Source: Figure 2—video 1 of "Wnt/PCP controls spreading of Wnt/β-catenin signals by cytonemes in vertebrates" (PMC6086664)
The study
Cytonemes are thin, actin-based cell protrusions that carry signalling proteins between cells. The authors ask how their formation is regulated, using zebrafish embryos, cultured cells and organoids. They examine the signalling protein Wnt8a and the receptor tyrosine kinase Ror2, and test whether and how the two interact.

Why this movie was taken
It is part of the imaging of tagged Wnt8a and Ror2 in living zebrafish embryos. For the related still images, mRNA was injected into single blastomeres at the 8–16 cell stage to make clones of expressing cells. Red is Ror2-mCherry (the receptor) and green is Wnt8a-GFP (the ligand); where both signals overlap, the merge looks yellow. One panel shows a single confocal plane of a gastrula-stage embryo at 6 hours post fertilization, filmed for about 20 min; the caption gives one frame every 15 s. The clock is printed at lower left. Scale bar 5 µm.

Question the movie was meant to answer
Where are Ror2 and Wnt8a found in these cells, how do their positions relate to each other, and does this change over time?

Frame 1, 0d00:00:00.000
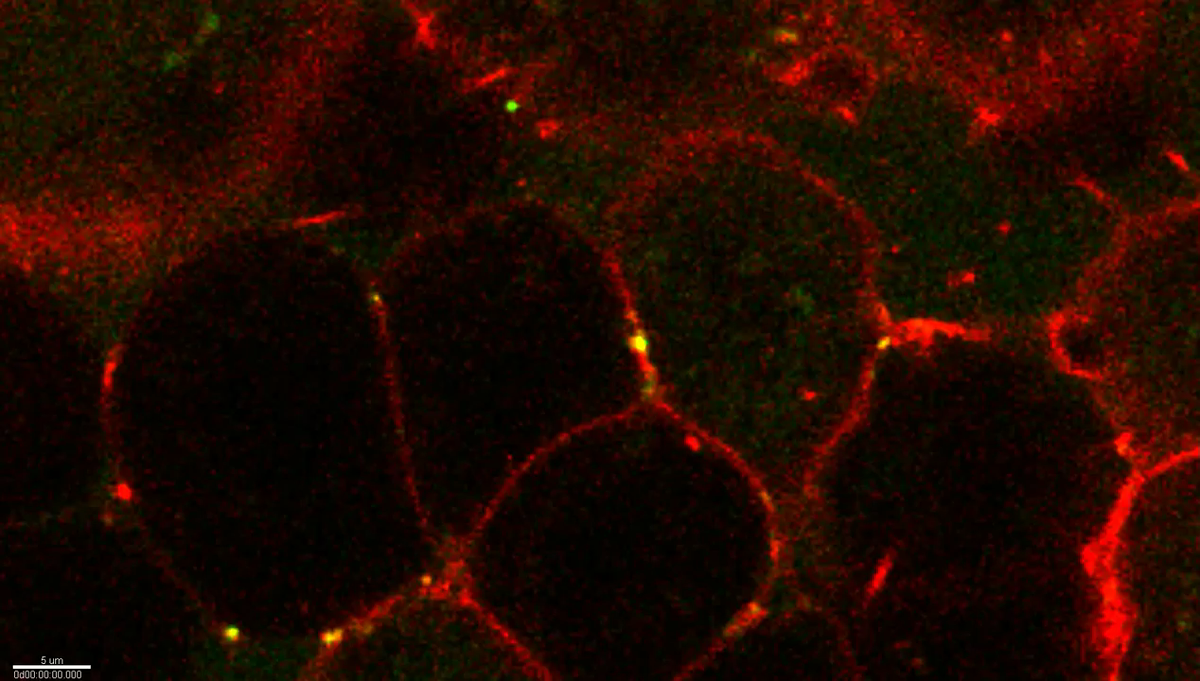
These are blastoderm cells of an early zebrafish gastrula, loosely packed embryonic cells that exchange signals while they move over one another. Wnt8a is a lipid-modified ligand that diffuses poorly on its own, and earlier work in zebrafish placed it on filopodia of producing cells and in clusters on receiving cells [PMC3888416]. Ror2 is a single-pass receptor tyrosine kinase best known for planar cell polarity signalling, which remodels actin. The movie asks whether ligand and receptor share sites on the membrane, and whether those sites persist.

At the start, Ror2 outlines the plasma membranes, unevenly: it is faint along some contacts and dense along others and in the extension reaching over a dark-bodied cell. Short Ror2-positive rods are probably protrusions cut by the optical plane. Wnt8a is concentrated in a few puncta, mostly on Ror2-labelled membrane at contacts or near cell junctions, where the two signals overlap. One bright Wnt8a spot near the upper cells has little Ror2 signal, so the overlap is not universal. Wnt8a also forms a diffuse haze, strongest in the spaces between cells, weaker inside some cells such as the upper right one, and nearly absent from the dark-bodied cells. Secreted ligand, or GFP cut from it, in the interstitial fluid would look like this, and mosaic expression could explain the dark cells. Overlap at this resolution shows proximity, not binding, and a single frame cannot say whether the puncta are stable, being secreted or being taken up.

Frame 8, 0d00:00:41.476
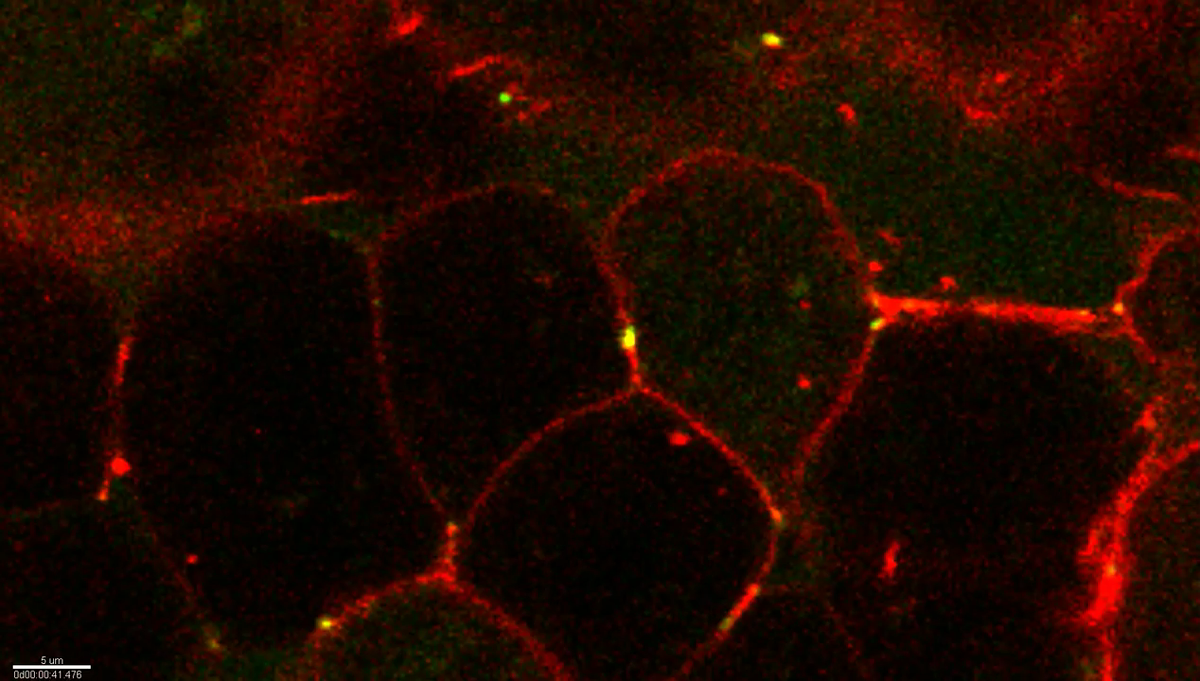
Ligand and receptor stay together at several membrane sites while the cells around them shift. The brightest Wnt8a punctum, on the contact above the central three-cell junction, keeps its Ror2 overlap, as does the one beside the dense Ror2 extension. This argues against chance crossings of fast-moving vesicles, but not for binding. The sites are not all permanent: one punctum at the lower left edge fades by 41 s, a brighter double-positive spot appears among the upper cells by about 20 s, and the Wnt8a spot with little Ror2 persists.

The Ror2 band over the dark-bodied cell lengthens from about 7 to 15 µm, mostly in the first 20 s, and meets the neighbour, where a small overlapping spot is now visible. The neighbour's curled edge opens out. Actin-driven protrusion or a spreading contact could explain this, but so could membrane tilting into the plane, since nearby outlines also change. The "extension" may therefore be a cell contact seen edge-on. The adjacent Wnt8a punctum stays near its base, so no transport along it is evident.

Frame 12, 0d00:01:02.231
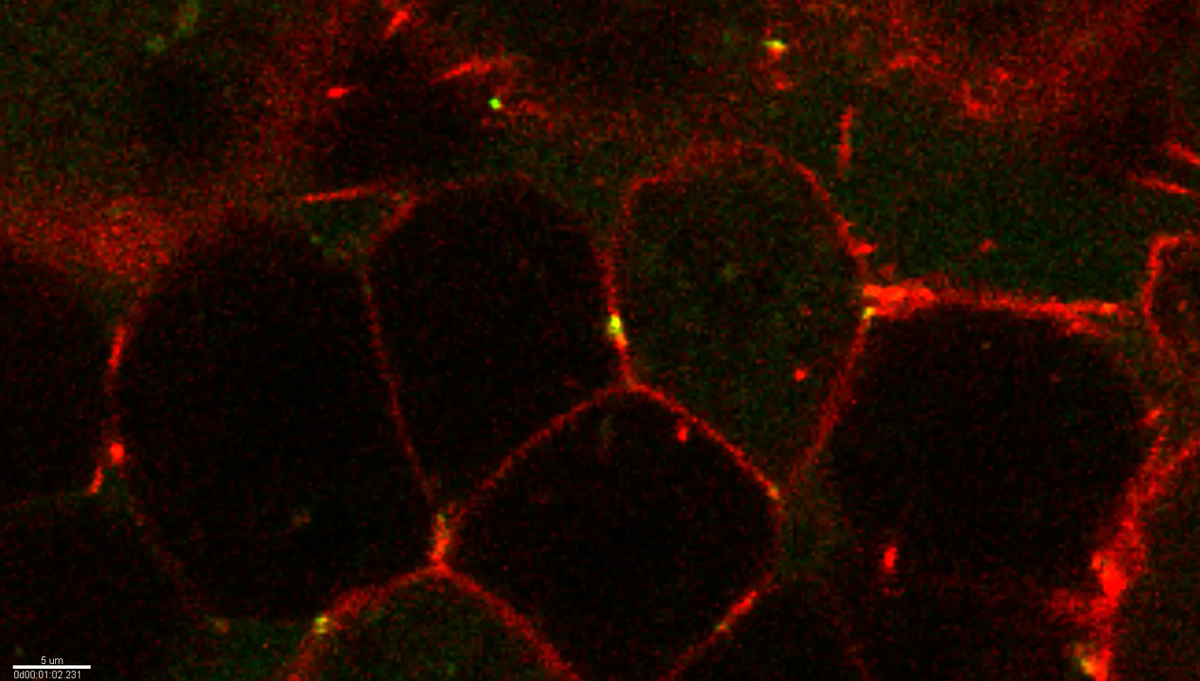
Wnt8a and Ror2 stay paired at the long-lived membrane sites while the cells keep shifting. The punctum above the central three-cell junction and the one at the base of the Ror2 band both move with their contacts by up to about 1 µm, as expected if they are held at the membrane or docked just beneath it. Other sites turn over: the small overlapping spot at the neighbour disappears, and another appears low on the thick right-hand contact. The upper double-positive spot now looks offset, with Wnt8a beside Ror2, so the two are not locked together everywhere, although movement between channel exposures could also separate them.

The Ror2 band no longer clearly meets the neighbour. Its far end splits into two strands as the neighbour's edge moves away, which could be a detaching protrusion or a contact tilting out of plane. Elsewhere, one Ror2 rod lengthens from roughly 3.5 to 6 µm and another, about 4 µm long, appears. Both fit dynamic protrusions, but neither carries an obvious Wnt8a spot.

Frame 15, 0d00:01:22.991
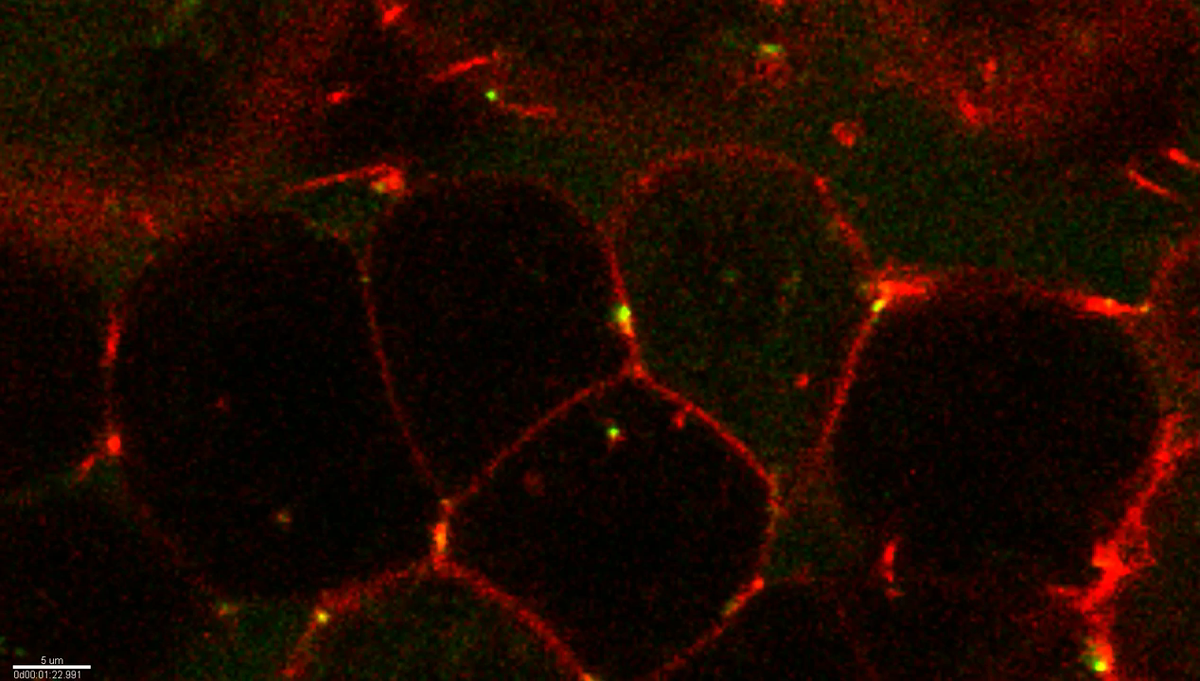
Wnt8a and Ror2 stay paired at the long-lived contact sites above the central junction and at the base of the Ror2 band, while new pairings appear elsewhere. A bright double-positive spot now lies inside the outline of the central cell, about 3 µm from the nearest contact, where there was only a faint smudge. It could be an endocytic or secretory vesicle carrying both proteins, or a protrusion crossing the plane.

Two rods now have Wnt8a at one end. The rod above the left-hand cells extends to about 7 µm and ends in a new double-positive patch at the upper vertex between those two cells. It spans a small intercellular space, so it could be a protrusion docking there or a cell edge closing the space. The isolated Wnt8a spot among the upper cells sits at the end of another Ror2 rod, roughly 4 µm long. Both resemble ligand-tipped cytonemes, though chance alignment is possible. Elsewhere a rod has given way to a small Ror2 ring, perhaps a vesicle or a protrusion cut crosswise.

The Ror2 band fades in the middle but stays dense at both ends, with a small overlapping spot again where it meets the neighbour. This favours a contact partly leaving the plane over a single retracting protrusion.

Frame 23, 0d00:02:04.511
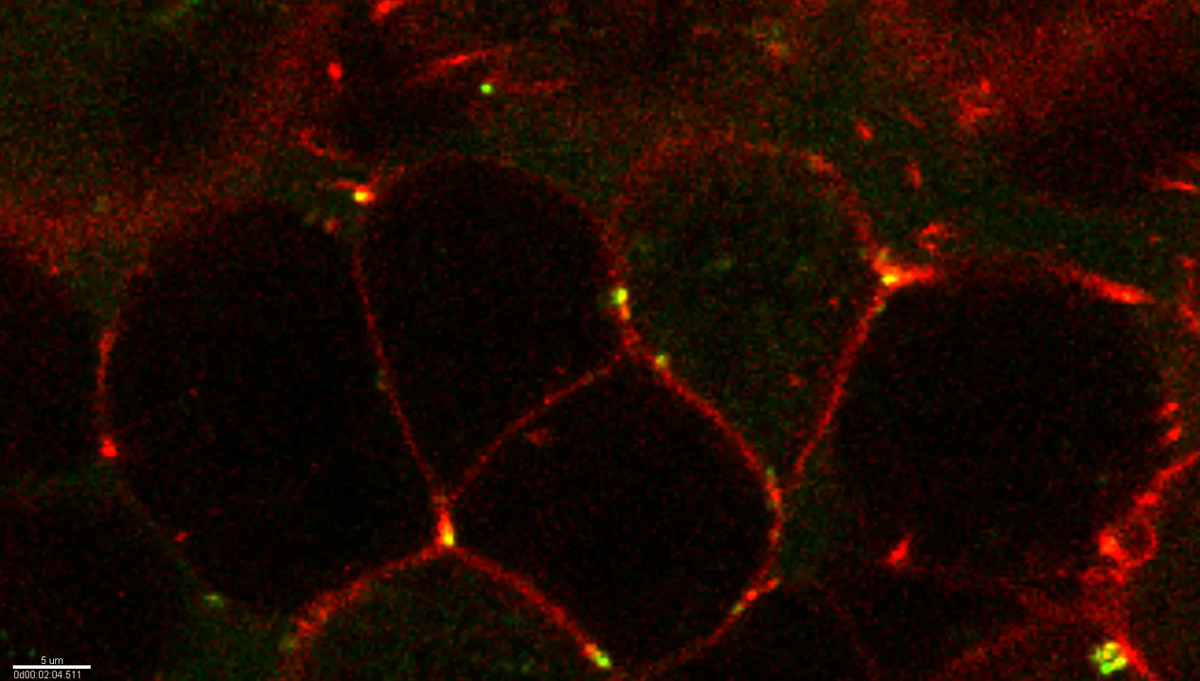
Wnt8a and Ror2 keep their long-lived pairing above the central junction and at the base of the Ror2 band, while other shared sites form or strengthen. The lower three-cell junction gains Wnt8a overlap by about 1:44, and by 2:04 a new double-positive spot sits on the contact just below the central junction. Clustering, vesicle docking or movement into the plane could each produce this. The spot inside the central cell is gone by 1:44, so it was mobile or passed through the plane.

Near the thick right-hand contact, the small Wnt8a spot becomes a lumpy cluster about 2 µm across, only partly overlapping Ror2, perhaps several vesicles gathering. Nearby Ror2 membrane forms a loop nearly 3 µm wide without obvious Wnt8a, possibly a fold or bleb. Higher up, the contact gives way to short Ror2 remnants, consistent with separation or tilting.

The upper Wnt8a spot persists while its Ror2 rod disappears and only faintly returns, weakening the earlier ligand-tipped cytoneme reading.

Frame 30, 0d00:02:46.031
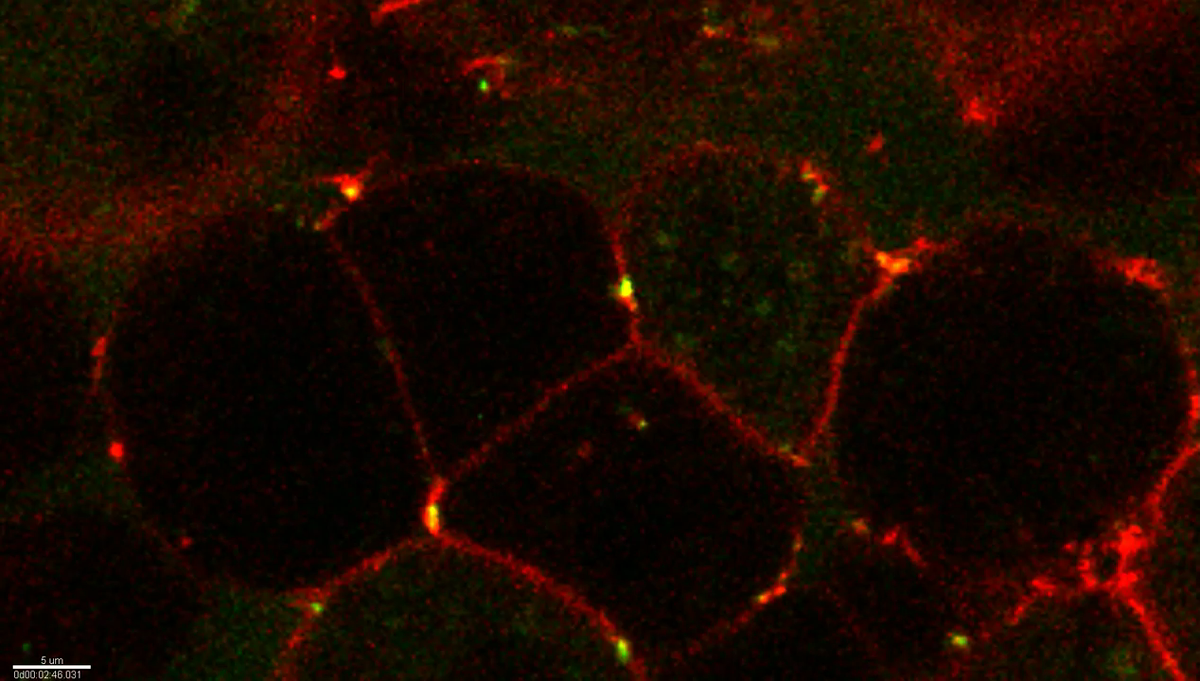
The dark-bodied cell below the Ror2 band rounds up while Wnt8a and Ror2 keep their pairing around it. By 2:46 its outline closes into a nearly circular profile about 20 µm across, and its contacts thin or part. Cells round up in this way before division, but a lifted or less adherent cell would also do so. The pairing above the central junction now spans nearly three minutes and that at the lower three-cell junction at least one, while other sites turn over within about 20 s. The spot below the central junction is gone by 2:25, and at the base of the Ror2 band overlap brightens, then weakens by 2:46 although Ror2 stays dense. Ror2 accumulation there evidently does not require constant ligand levels.

The lumpy Wnt8a cluster collapses to a haze by 2:25, through dispersal or loss from the plane. Another Wnt8a spot strengthens about 10 µm away, but no path links them. A small double-positive spot again lies inside the central cell, favouring vesicles over a protrusion. Faint Wnt8a puncta with little Ror2 become clearer inside the upper right cell, perhaps secretory or endocytic carriers.

The Ror2 loop gives way to a broad sheet, then a narrower gap where contacts meet, probably as the rounding cell's membranes tilt or re-appose. The band's far end compacts into a patch.

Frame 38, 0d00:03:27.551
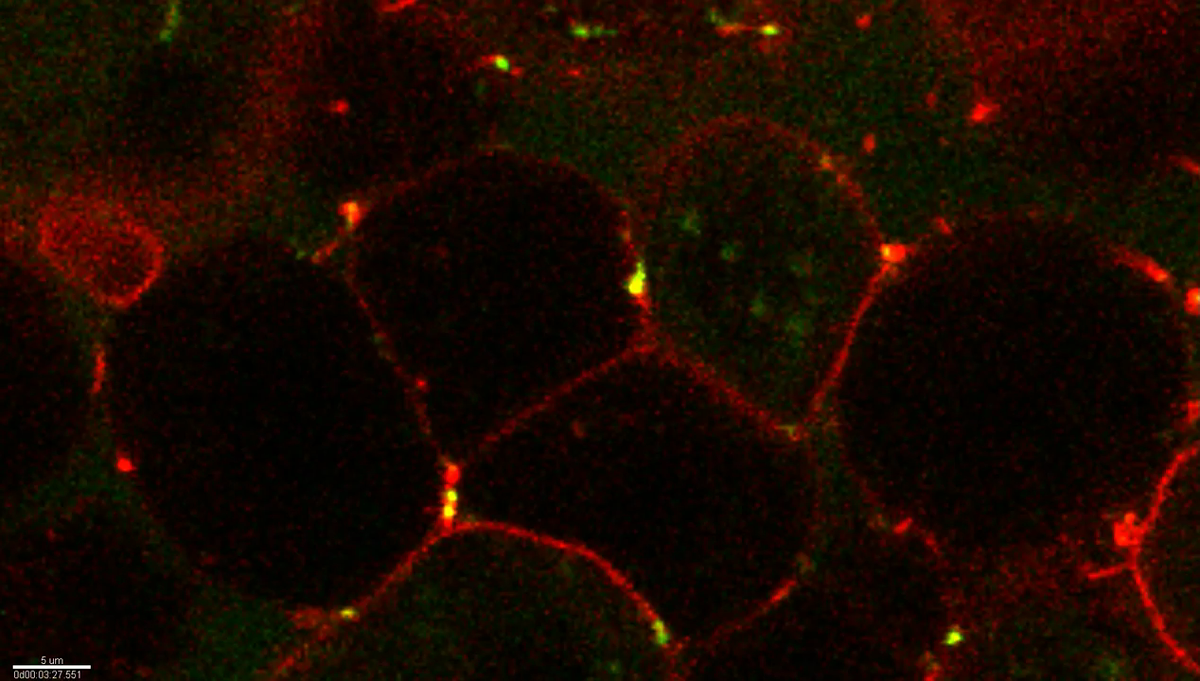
Wnt8a and Ror2 stay paired at the two longest-lived contact sites even as these sites are reorganized. The patch at the lower three-cell junction, continuous at 3:06, resolves by 3:27 into two double-positive beads beside a bead of Ror2 alone, so Ror2 can cluster there without detectable ligand. The Wnt8a above the central junction stretches along the contact, then compacts, fitting a cluster remodelled in place. The spot inside the central cell is gone by 3:06.

Among the upper cells, a curved Ror2 rod that has been present since the start gains a bright Wnt8a spot at one end by 3:06, as the older isolated Wnt8a spot beside it dims. Only about 3 µm of the rod remains visible by 3:27. Ligand joining a lasting Ror2-positive process resembles a loaded cytoneme, but the Wnt8a could have moved along it, jumped from the neighbouring spot or come into the plane, and no transfer is seen.

Within about 20 s, a rounded Ror2-outlined profile 7–8 µm wide appears beside the left cell, probably a bleb or a neighbour's edge entering the plane; it carries no clear Wnt8a. The lower cell bulges into the central cell, and the right-hand Ror2 loop resolves into a smooth contact, a compact cluster and a short rod.

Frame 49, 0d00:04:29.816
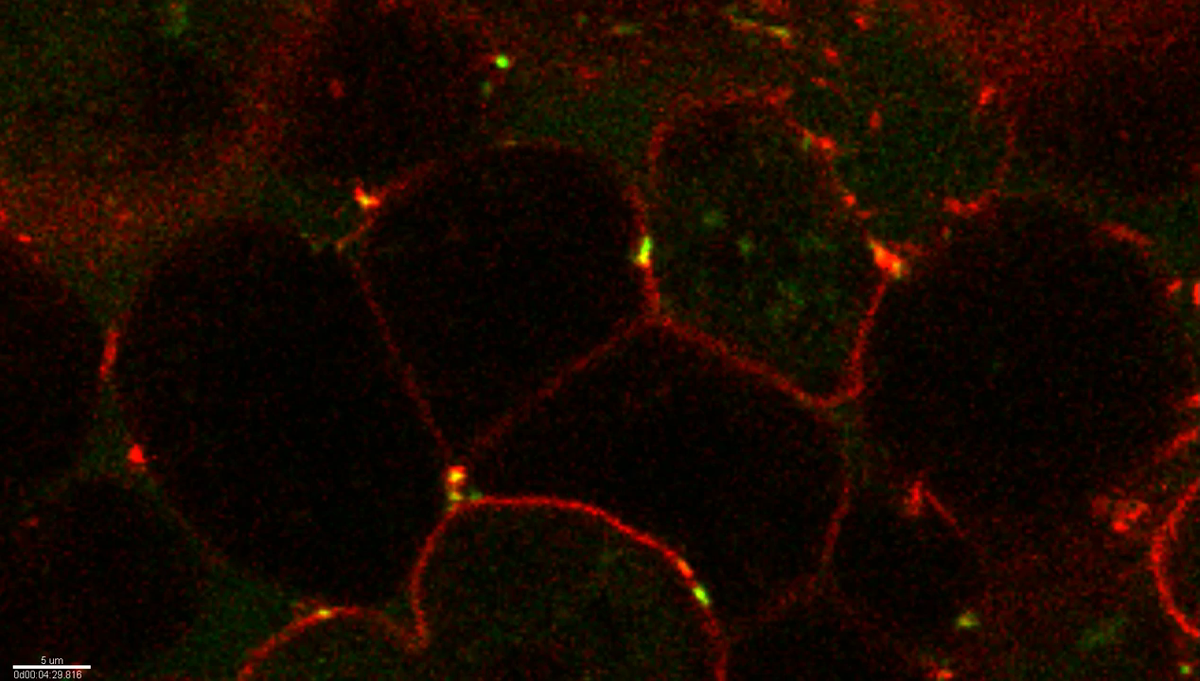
Wnt8a and Ror2 remain paired above the central junction beyond four minutes, but the proportions shift within shared sites. That Wnt8a cluster briefly resolves into beads, then shrinks. At the lower three-cell junction, two double-positive beads persist to 4:09. By 4:29 Wnt8a is weaker there and a small, mostly Wnt8a spot lies just off the junction. This could be release, uptake or movement through the plane.

On the contact between the lower and central cells, a Wnt8a-rich bead sits beside a Ror2-rich bead from 4:09 to 4:29, so neighbouring clusters can differ in composition. The bead moves about 3 µm as the lower cell bulges, so membrane carriage probably explains much of its displacement. That cell's left flank becomes a steep boundary as a neighbour's rounded edge enters view.

The rounded Ror2 profile shrinks by 3:48 and is gone by 4:09, and the right-hand Ror2 cluster separates from its contact. Among the upper cells, Wnt8a stays at the end of its Ror2 rod, about 3 µm long, at 3:48 and 4:09. The rod then shortens to a stub by 4:29 while the Wnt8a spot stays bright. Ligand and rod end thus kept together for about a minute, and the shortening fits retraction or tilting, but no delivery is seen.

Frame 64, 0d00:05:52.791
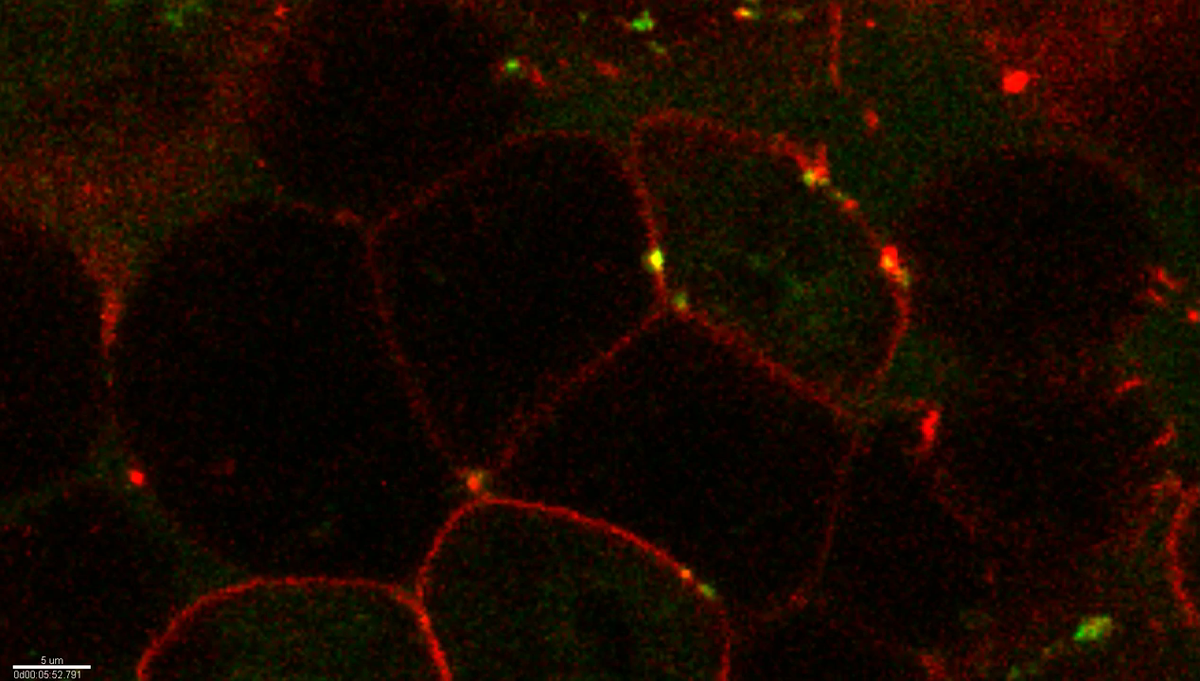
The large dark neighbour of the upper right cell begins to divide. Its round profile, about 20 µm across at 4:29, narrows and lengthens to roughly 24 by 15 µm by 5:32, and at 5:52 a waist about 8 µm wide is pinched in from both sides, as expected of a cleavage furrow. The diffuse Wnt8a haze of the intercellular spaces fills the opening notch, and the upper right cell bulges into it. That cell's Ror2 patch, with Wnt8a alongside, stays on its membrane as the neighbour pulls away, suggesting that intact adhesion is not needed to hold the patch. A Ror2 rod beside the notch lengthens to about 4 µm, then shortens, without obvious Wnt8a.

Away from the division, Wnt8a and Ror2 remain paired above the central junction for nearly six minutes, and a second, smaller shared spot appears beside that junction at 5:11 and persists. The lower junction keeps its Ror2, but its Wnt8a beads gather by 5:11 and then dwindle to one weak overlapping spot, so receptor again outlasts ligand. The Wnt8a-rich and Ror2-rich beads on the lower cell's contact stay side by side, though dimmer.

The rounded lower-left cell meets the lower cell along a broad Ror2-rich contact with no clear Wnt8a. Receptor thus lines new contacts without matching ligand clusters.

